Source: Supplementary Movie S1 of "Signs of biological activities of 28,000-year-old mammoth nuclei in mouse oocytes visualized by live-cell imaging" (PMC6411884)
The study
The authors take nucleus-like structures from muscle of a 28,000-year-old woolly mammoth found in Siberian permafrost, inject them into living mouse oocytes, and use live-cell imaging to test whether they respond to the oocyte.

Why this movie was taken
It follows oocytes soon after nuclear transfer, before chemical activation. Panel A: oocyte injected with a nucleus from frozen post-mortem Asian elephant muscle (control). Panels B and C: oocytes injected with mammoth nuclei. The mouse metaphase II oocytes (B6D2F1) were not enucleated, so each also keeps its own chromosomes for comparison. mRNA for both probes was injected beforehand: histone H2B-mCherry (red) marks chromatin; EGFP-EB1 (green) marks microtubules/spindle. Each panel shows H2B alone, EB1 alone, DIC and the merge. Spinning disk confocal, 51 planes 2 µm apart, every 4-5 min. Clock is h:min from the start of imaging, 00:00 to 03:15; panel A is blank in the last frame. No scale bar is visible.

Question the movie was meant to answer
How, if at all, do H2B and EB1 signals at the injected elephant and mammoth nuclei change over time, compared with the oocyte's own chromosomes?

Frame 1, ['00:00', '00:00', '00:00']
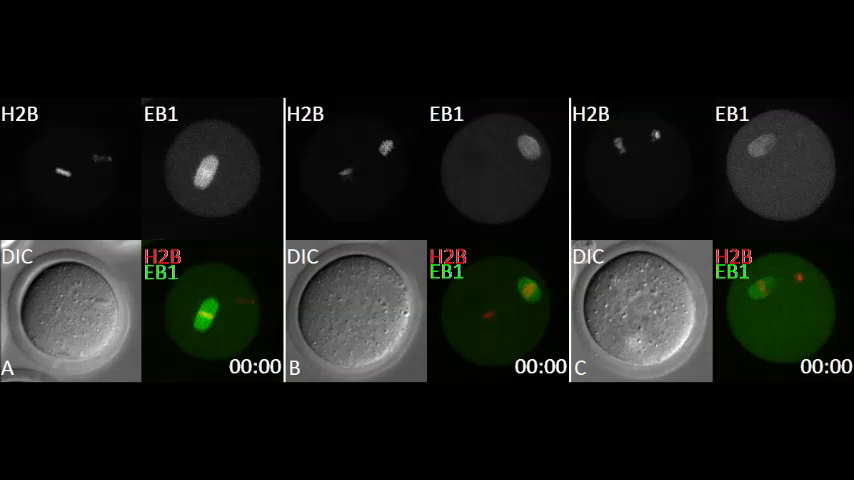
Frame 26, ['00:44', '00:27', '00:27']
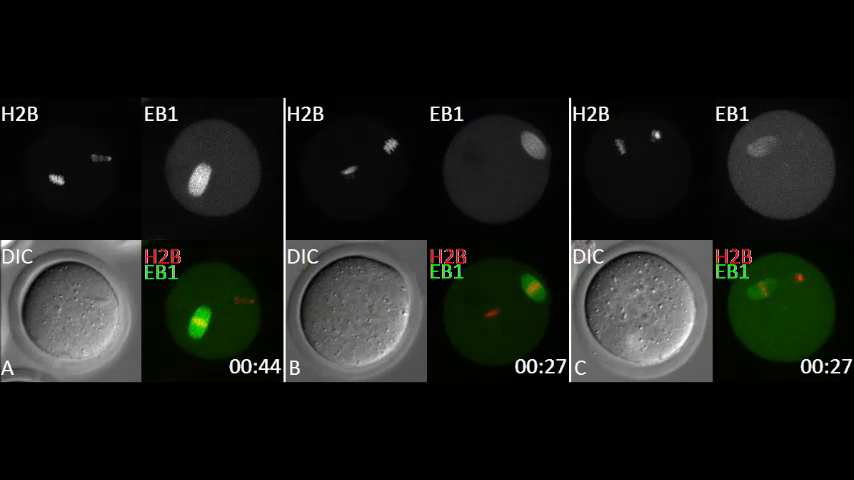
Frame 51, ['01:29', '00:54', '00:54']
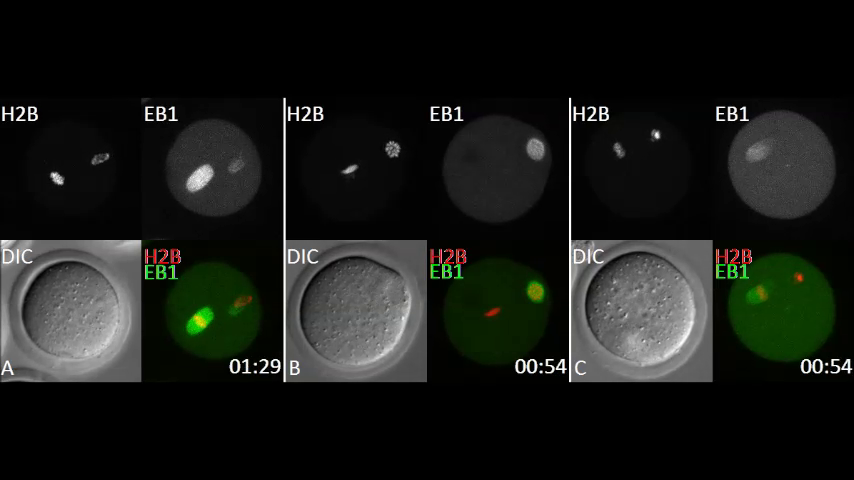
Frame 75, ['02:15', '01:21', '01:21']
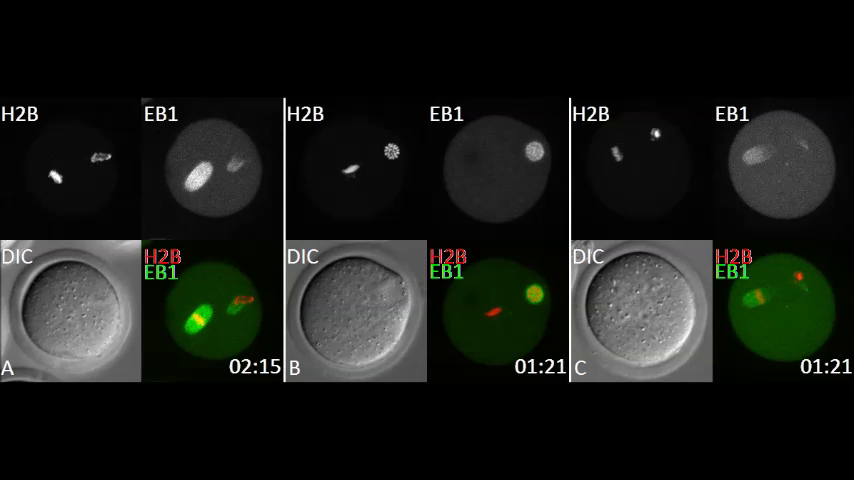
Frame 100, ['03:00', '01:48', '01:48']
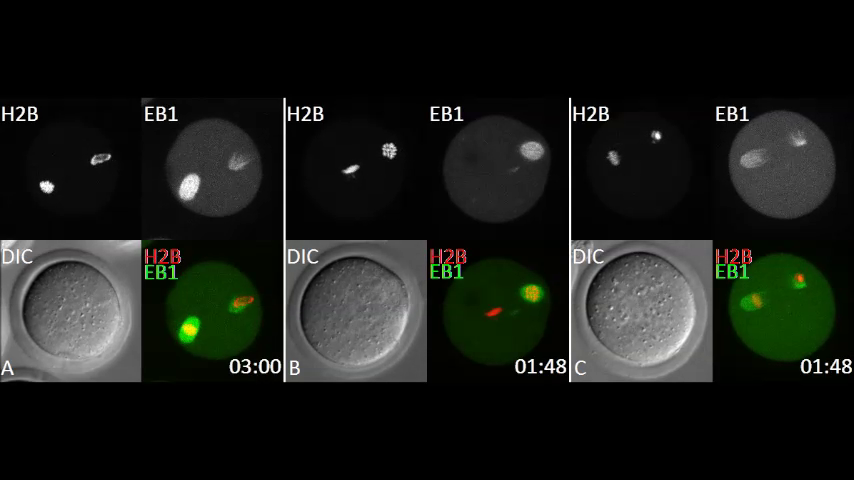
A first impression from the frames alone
The dense DIC structure at the elephant donor fades as microtubules first appear there. Seen: a dark, sharp, elongated groove in DIC lies at about the same relative position as the donor H2B body. It is clear to about 00:44, weakens from about 00:54 to 01:09 and is nearly gone by 01:19-01:29. Faint EB1 specks start near it at about 00:54, and an EB1 patch is present by about 01:14-01:19, while the H2B body shortens and widens. A smoother, granule-poor streak then occupies the site. The notes mention the groove but not its loss. Known: metaphase cytoplasm dismantles nuclear envelopes and lamina of injected nuclei. Inference: removal of a refractile shell (residual envelope, lamina, cross-linked muscle protein) may be the rate-limiting step that exposes chromatin to the spindle machinery, which would explain the delay between H2B and EB1. The groove could instead have left the DIC focal plane as the body tilted.

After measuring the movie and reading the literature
Elephant nucleus's groove fades, then returns
In the one oocyte shown with an injected elephant nucleus, the dark groove marking that nucleus weakens as microtubules first appear nearby but returns twice afterwards, which argues against a shell dissolving for good to let the spindle in; a change of viewing angle is likely but untested.

The first reader saw a dark DIC groove over the injected elephant nucleus fade as microtubules appeared, and suggested that a residual shell was being removed, admitting the spindle machinery.

The deciding tests (DIC z-planes, lamin or membrane label, more elephant oocytes) cannot be run on this material, so the cause is not established. What can be said concerns one oocyte.

The groove is real and sits on the H2B body. It weakens from 19.7 at the start to 14.1 at frame 52, but it is not gone, and the window ends at a minimum. By frame 60 it is back at 20.2, with much EB1 already present; it falls to 10.9, returns to about 18 near 02:30, and only at the end reaches control level. Two recoveries in this one oocyte count against the permanent loss of a shell as the cause of the fade.

Timing also speaks against gating. The first EB1 specks lie 16-18 px below the body's centre, off the groove, and later reach it, as the body shortens and widens. Converging asters are known in mouse meiosis I oocytes, and foreign chromatin induces a second spindle in MII eggs.

My preferred cause is a flat, refractile body changing tilt or depth in a fixed DIC plane. From t14 to t35 groove depth falls as projected H2B area rises (-0.84 to -0.88), also with EB1 and time held constant (-0.89). But several results go against it. The link disappears at a 50% threshold. It does not repeat in the three other donors (+0.80, +0.07, +0.37), although these turn little. EB1 keeps its own relation to the groove once area is held constant (-0.70). The early decline happens with little shape change. A small focus or stage shift near t18-22 is also visible, though cortex sharpness does not track the groove. I therefore put tilt at about 65%.

The fade with EB1 onset repeats in 0 of 3 other donors, all mammoth. Only MOESM4 is a fair comparison: its patch stays at 21.8-29.5 while EB1 appears close by. Panel B, reported without a spindle, becomes more visible, so DIC contrast can change without a spindle.

The paper reports H2B uptake and spindle formation here, but I found no account of the groove; Fig. S7 could not be displayed.

A slow, genuine loss of refractive material remains possible. The interest is low.

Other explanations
1. Loss of a shell (envelope, lamina, protein) gates spindle access: about 6%. For: early decline precedes EB1; EB1 couples to groove with area held constant (-0.70, t14-35); final fall accompanies the EB1 surge; elephant nuclei are lamin B2-positive (Fig. 3a). Against: two recoveries with EB1 already present; first EB1 lies off the body; MOESM4 keeps its dark patch (21.8-29.5) while EB1 appears close by, though some of that EB1 sits on a detached fragment.
2. Slow real loss of refractive mass, not gating spindle onset, with tilt on top: about 15%. For: early decline, final 5.6. Against: t21 peak equals the start.
3. Small focus or stage shift of the whole oocyte: about 10% as main cause. For: sharpness rises at t18-19, cortex edge rises from 32.6 to about 35 over t17-22, and a large DIC step at t21-22 (3.27 against median 1.76). Against: cortex edge and local texture do not track the groove at t14-35 (-0.17, -0.14), and texture correlation stays 0.87-0.96.
4. Compression or other: about 4%. Groove is clear of controls at most points, but only comparable to the darkest at t26-27 and t35-38.

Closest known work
Nearest opened: PMC2664963 (passages): DNA-coated beads and sperm chromatin injected into mouse MII eggs induce bipolar spindles beside the maternal one. Same: second spindle on foreign chromatin. Differs: beads have no envelope; no DIC fading.
PMC6411884 (opened): source; same oocyte and EB1 delay, no DIC analysis.
PMC5051731 (opened, passages): asters from scattered MTOCs converge on chromatin in mouse meiosis I. Same: off-chromatin asters arriving. Differs: meiosis I, own chromosomes.
PMC3540074 (opened, passages): freeze-dried sheep nuclei form pronuclei in enucleated oocytes. Same: non-viable stored donor. Differs: no spindle or DIC timing in passages read.
PMC4501430 (abstract only): MTOC fragmentation.
Left as new: only an unexplained, reversible DIC contrast change in one oocyte. Searches found no such report.

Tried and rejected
Mask dilution: repeated with a fixed window, same time course. Thresholds: area link -0.88, -0.86, +0.15 at 20, 35, 50%. Step-to-step changes: area -0.42, minor axis -0.51, EB1 -0.23. Minor axis at t14-35: -0.70, shift P only 0.048. H2B total: -0.92 at t0-9 but -0.26 at t14-35, so a shared early trend. My earlier reading that EB1 hardly matters was too strong: its partial correlation with area held constant is -0.70. Whole-series EB1 correlations (-0.72 mask, -0.74 fixed) are shared with the late fall of the groove. A repeat of the area link in other donors failed. Panel C is a weak test, its donor being scarcely visible in DIC early on. Panel segmentation first failed on image bounds and was rerun.

